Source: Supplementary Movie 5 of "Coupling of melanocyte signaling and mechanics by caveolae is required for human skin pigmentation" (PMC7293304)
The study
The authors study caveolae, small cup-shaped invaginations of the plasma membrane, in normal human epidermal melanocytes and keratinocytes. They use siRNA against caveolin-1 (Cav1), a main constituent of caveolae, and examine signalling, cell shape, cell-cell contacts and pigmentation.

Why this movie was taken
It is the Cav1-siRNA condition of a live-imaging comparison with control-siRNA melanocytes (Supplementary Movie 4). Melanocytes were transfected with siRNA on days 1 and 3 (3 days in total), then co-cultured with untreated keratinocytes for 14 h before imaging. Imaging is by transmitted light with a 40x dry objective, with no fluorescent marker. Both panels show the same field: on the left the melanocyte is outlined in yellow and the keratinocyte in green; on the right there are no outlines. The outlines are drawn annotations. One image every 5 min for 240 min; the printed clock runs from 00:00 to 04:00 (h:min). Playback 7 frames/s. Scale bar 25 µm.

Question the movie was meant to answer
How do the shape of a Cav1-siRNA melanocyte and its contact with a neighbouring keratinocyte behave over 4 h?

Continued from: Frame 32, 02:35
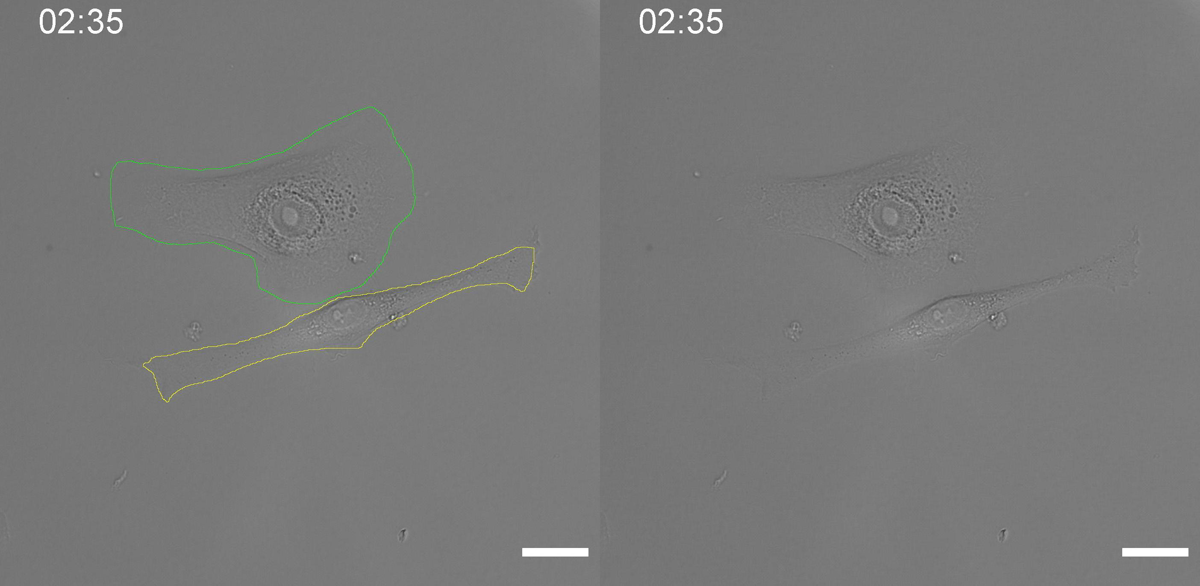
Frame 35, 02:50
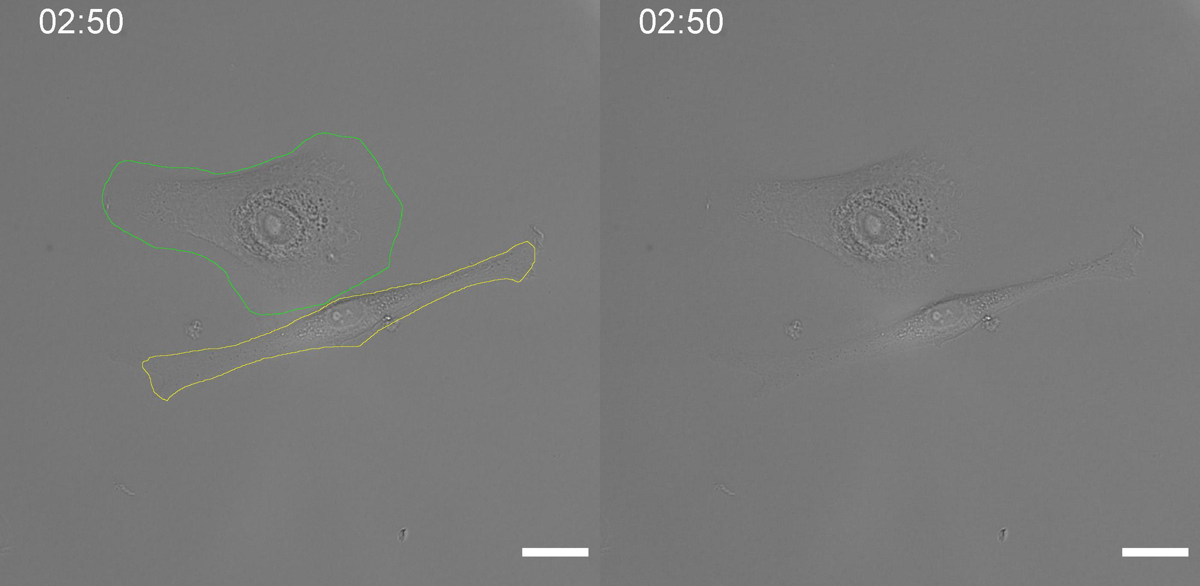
The keratinocyte is now translocating as a whole, because its body and rear move faster than its front. Its nucleus travels about 7 µm in fairly steady steps, partly toward the melanocyte's side, while the leading lobe gains only about 3 µm. The rear margin comes in by 5 µm, and its free-side corner drops by about 11 µm, mostly after 02:40, probably as adhesions release under actomyosin tension. Meanwhile the lower front corner spreads about 10 µm beside the melanocyte, filling the step below the lobe.

That spreading does not rebuild broad contact. Outlined contact holds at about 10 µm beside the melanocyte nucleus, since the corner gains ground alongside the melanocyte rather than onto it.

The debris clump moves another 8–9 µm, but now only slightly faster than the keratinocyte nucleus, so the cell's own movement could explain most of it and the case for retrograde flow weakens.

The Cav1-siRNA melanocyte stops advancing but keeps what it gained: the thin sheet at its blunt pole stays about 12 µm past the drawn outline and becomes easier to see, so it was not a brief flicker. The nucleus holds, and the long-process fan narrows slightly as one corner ruffles outward. None of this faces the keratinocyte.

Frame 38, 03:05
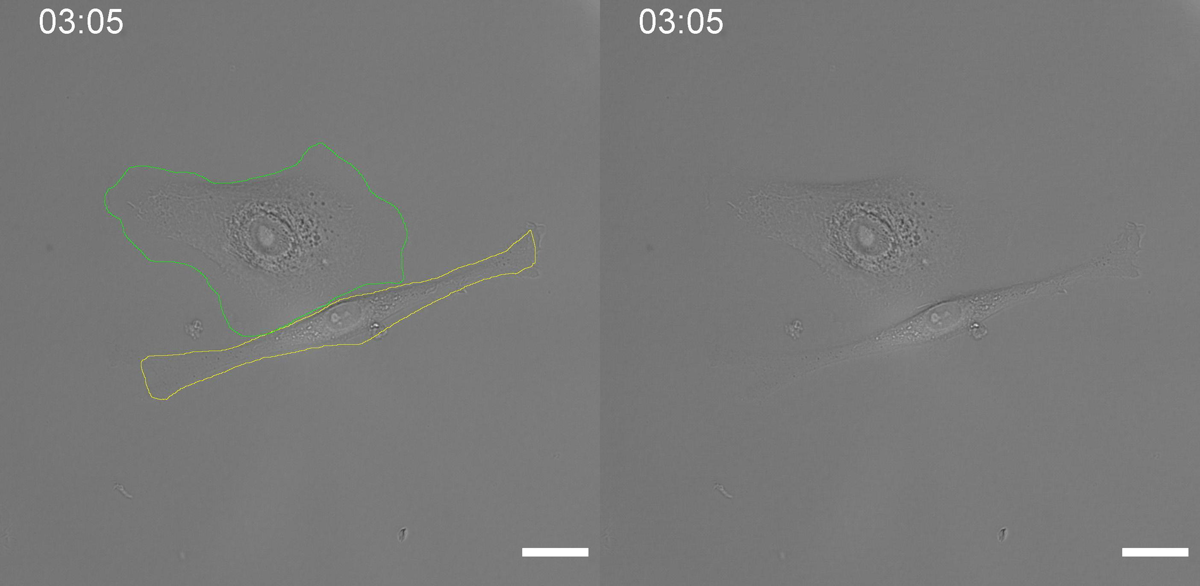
The keratinocyte rebuilds broad contact by spreading its melanocyte-facing side onto its neighbour while its main front stalls. Its lower front corner advances roughly 4 µm per 5 min until 03:00, then nearly stops on reaching the melanocyte, and its lower rear corner spreads about 6 µm onto the border. The outlined borders now coincide for roughly 25 µm beside the melanocyte nucleus and run within a few micrometres for a similar length along the base of the long process, mostly gained between 02:55 and 03:00. Slowing at the border suggests the melanocyte limits further spreading, though stronger adhesion cannot be inferred.

The leading lobe makes no net gain, the far rear margin becomes notched by 03:00, and the nucleus moves about 5 µm, largely toward the melanocyte. Protrusion has probably been redirected sideways. The debris clump no longer outpaces the nucleus, weakening the retrograde-flow reading further.

The Cav1-siRNA melanocyte is quiet. Its nucleus is still, the thin sheet at its blunt pole holds its reach, and the ruffling corner of the long-process fan moves no more than about 2 µm; the drawn outline only now includes it.

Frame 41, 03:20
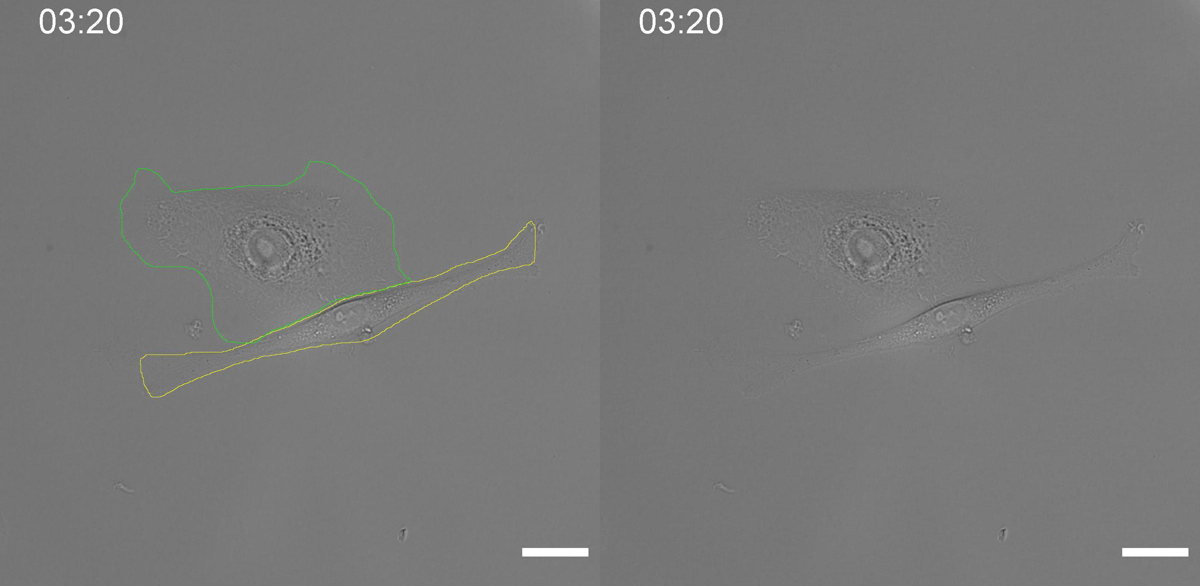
The keratinocyte is contracting almost everywhere except where it meets the melanocyte. Its former leading lobe has gone from stalling to withdrawing, losing 5–6 µm, about 2 µm per 5 min. The far free-side corner comes in by about 7 µm, and the flank between the two free-side corners pulls straight. Such retraction suggests sustained actomyosin tension with weakening protrusion. Curved folds parallel to the withdrawing margin, strongest at 03:15, are probably membrane ruffles thrown up as the lobe loses its grip.

On the melanocyte side, the keratinocyte's lower corner creeps about 5 µm outward and its nucleus moves about 4 µm closer. By 03:15 the remaining gap along the base of the long process nearly closes, so the outlined borders coincide or run within about 2 µm for roughly 70 µm. Adhesion could be holding this margin, but spreading against an obstacle would look alike.

The Cav1-siRNA melanocyte stays a spindle, its nucleus shifting at most 2 µm. The thin sheet at its blunt pole creeps about 5–6 µm farther out, parallel to the border rather than toward the keratinocyte. The longer contact is again the keratinocyte's doing.

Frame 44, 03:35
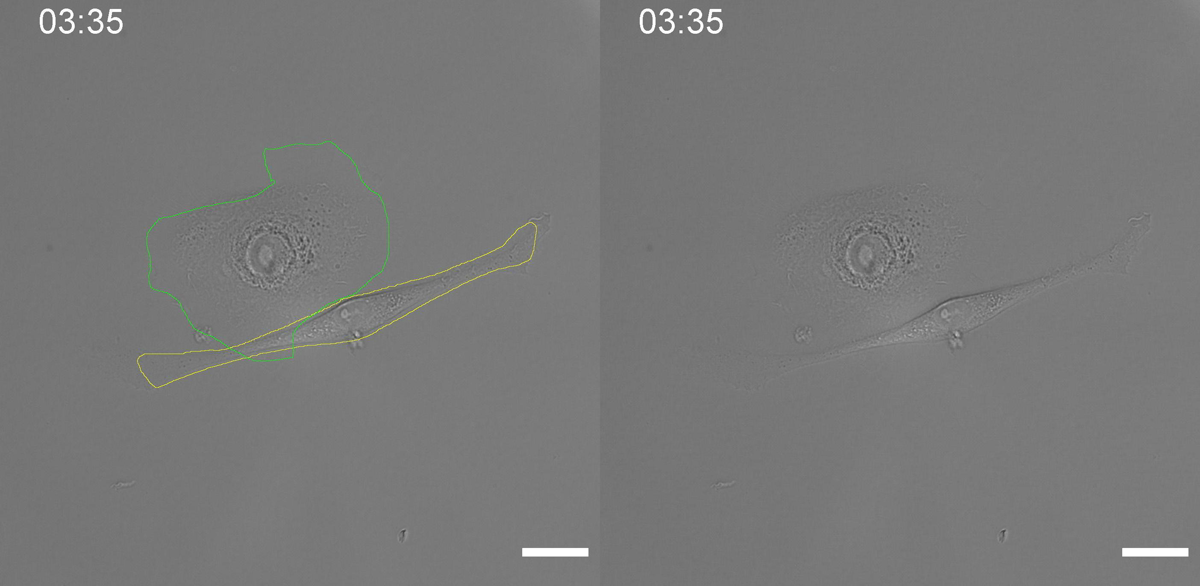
The keratinocyte changes from meeting the melanocyte edge to edge to spreading a thin lamella across it. Its melanocyte-facing corner crosses the near border of the blunt-pole arm by 03:25, advances about 2–3 µm per 5 min, and reaches just past the far border by 03:35, with overlap growing from about 23 to 36 µm along the arm. A clump of debris that had lain still beside the arm starts to move at 03:30 to 03:35, just as the outlined margin reaches it, which supports a real advancing lamella that the outline alone could not establish. The melanocyte therefore blocks spreading only briefly. Transmitted light cannot show whether the lamella goes over or under.

Meanwhile the former leading lobe retracts another 10 µm, a free-side lobe grows about 7 µm, and the nucleus shifts by 2 µm at most. Actin growth has probably moved to these two sites as contraction removes the old front. Contact along the base of the long process opens from 03:25, so overlap replaces length rather than adding to it.

The Cav1-siRNA melanocyte does not recoil, but it is not inert: the free-side corner of its blunt pole narrows by a few micrometres, and the long-process end ruffles and advances about 4 µm. Its nucleus holds.

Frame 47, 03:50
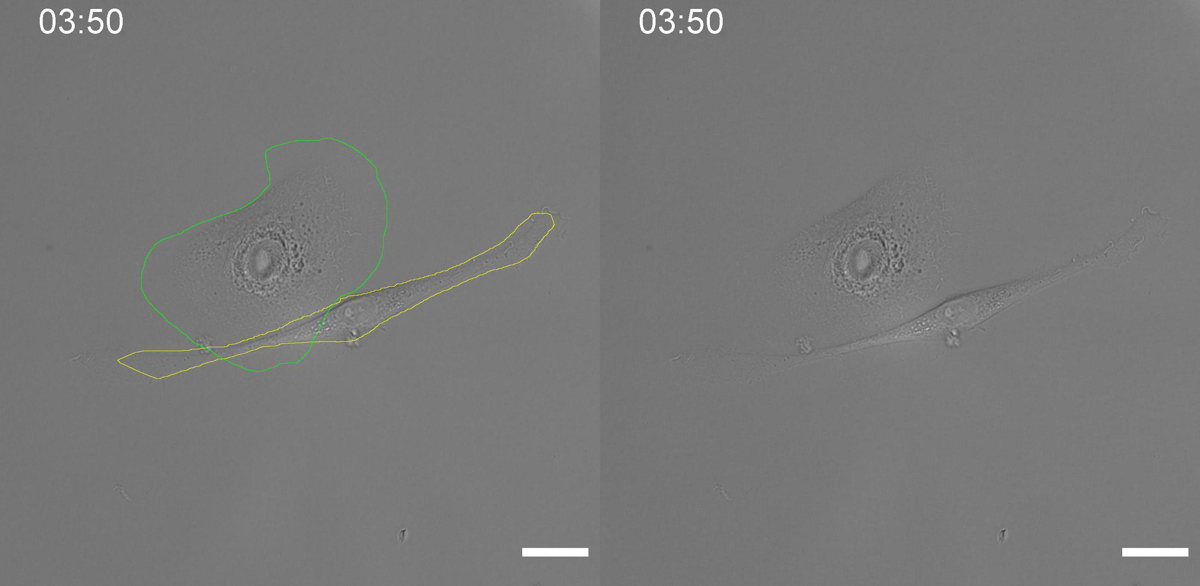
The Cav1-siRNA melanocyte stretches at both ends. The thin sheet at its blunt pole advances about 8 µm and carries a bright curved ruffle at its front at 03:50, while the long-process tip gains about 6–7 µm. The nucleus moves no more than 2 µm, so this is two-ended extension rather than migration, probably actin growth at both tips. The blunt pole's true margin lies well beyond the drawn outline: its pointed shape is an outlining effect, and the end is a broad, very thin sheet. The keratinocyte's lamella might have triggered this growth, but the same sheet was extending before any such overlap, so continued spontaneous elongation is more plausible.

The keratinocyte widens its overlap from about 36 to 52 µm along the blunt-pole arm. Its lamella first moves about 3 µm past the arm, then spreads sideways toward the melanocyte nucleus. The debris clump at its margin shifts another 3–4 µm onto the arm with it. Its free-side flank draws in by 6–9 µm and curves smoothly, as actomyosin tension would do, while its nucleus shifts only about 2 µm. The melanocyte does not pull away from the overlapped region.

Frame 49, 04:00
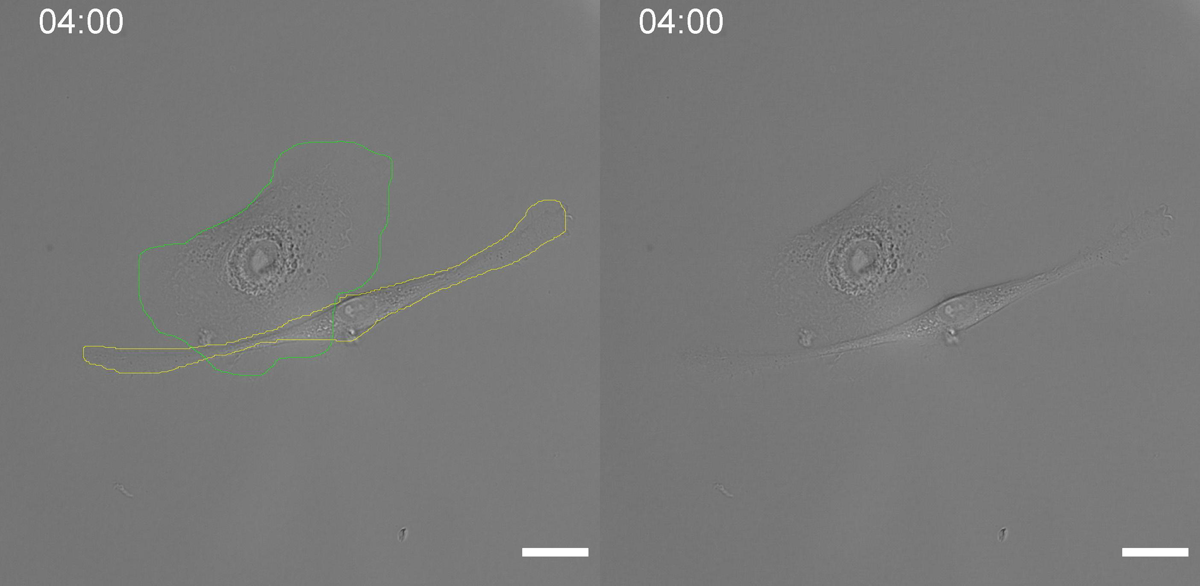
The Cav1-siRNA melanocyte ends the movie fully stretched, but it gains little more length. The thin sheet at its blunt pole had already reached this far at 03:50; its front now holds or draws back slightly, its edge ruffle disappears, and it looks denser. The large jump in the drawn outline mainly catches up with it. The long process advances by 2–5 µm. The nucleus does not move, and the cell is a spindle roughly 190–195 µm long, probably held out by actin-rich ends on both sides. It remains bipolar, with no lasting side dendrite.

The keratinocyte's nucleus moves 2 µm at most. Its overlap grows from about 52 to 57 µm along the blunt-pole arm, reaching the melanocyte nucleus, while its far upper corner spreads about 6 µm.

Over 4 h, contact was lost and rebuilt mainly through keratinocyte movement. The melanocyte elongated without targeting its partner. Attributing this to Cav1 loss needs control cells, and neither adhesion strength nor pigment transfer is visible here.

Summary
A melanocyte and a keratinocyte form the smallest epidermal pigment unit. Their contact depends on protrusion, contraction and adhesion in both cells, probably driven by actin and myosin, which are not visible here. The untreated keratinocyte was the restless partner. It crawled and stretched by 00:45, collapsed one end by 00:55, sent a lobe parallel to the melanocyte from 01:25 until about 02:50, withdrew it after 03:05, and spread over the melanocyte's blunt-pole arm from 03:25. Outlined contact was marginally lost at 00:45, back by 00:50, lost from 01:25, and rebuilt by 02:20. It then varied in length until the end, when overlap reached about 57 µm.

The Cav1-siRNA melanocyte stayed bipolar and largely in place. Its length was about 125 µm until 01:00 and about 155 µm by 02:05. After a short pause, a very thin sheet grew from its blunt pole from 02:30, beyond the drawn outline, taking it to about 170 µm by 02:35 and 190–195 µm by 03:50, where it stayed. The free flank only ruffled or formed low corners.

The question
The Cav1-siRNA melanocyte kept a simple spindle shape, lengthened by about half, and formed no lasting side dendrite (00:00, 02:05, 04:00). Contact was intermittent: the outlined borders were more than about 1 µm apart in roughly 12 of 49 images, mainly from 01:25 to 02:15. The keratinocyte made most of these changes, and no melanocyte protrusion targeted it. In the control film (Supplementary Movie 4) the melanocyte stayed branched, usually with four process tips, and touched an outlined keratinocyte in nearly every image. The contrast fits simpler shape and looser contact after knockdown.

It is not proof. This is one melanocyte per condition, the control field held more keratinocytes, and a second control melanocyte (Supplementary Movie 2) became nearly two-ended itself. Knockdown is not visible, outlines cannot prove adhesion, and the keratinocyte's outline changes as if interpolated between drawings about 20 min apart, so its short-term rates are uncertain. In other migrating cells, caveolae promote RhoA/ROCK-driven rear retraction, and losing them inhibits it (PMC11509677). A cell that extends both ends without retracting either would fit that, but contractility was not measured.

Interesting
First, the keratinocyte's nucleus strayed as far as 39 µm by 01:35 but finished about 6 µm from its start. This could mean attraction to the melanocyte, or a chance random walk. Confidence in the return is high, in attraction low. Tracking many keratinocytes with and without a melanocyte neighbour would test it.

Second, the keratinocyte spread across the melanocyte's arm after 03:25 without either cell recoiling, suggesting weak contact inhibition of locomotion between these cell types, or spreading underneath. Debris that had lain still beside the arm moved when the lamella's margin reached it, so confidence in the overlap is moderate to good. Membrane dyes with confocal sections, plus cadherin labelling and control melanocytes, would separate these.

Third, a debris clump beside the melanocyte's free flank moved about 23 µm from the base of the long process to beside the nucleus (02:05, 03:05, 04:00), while the nucleus barely moved. Surface flow could carry it, though drifting debris is possible. Confidence is low to moderate. Coated beads, actin imaging and actin inhibitors would test it.

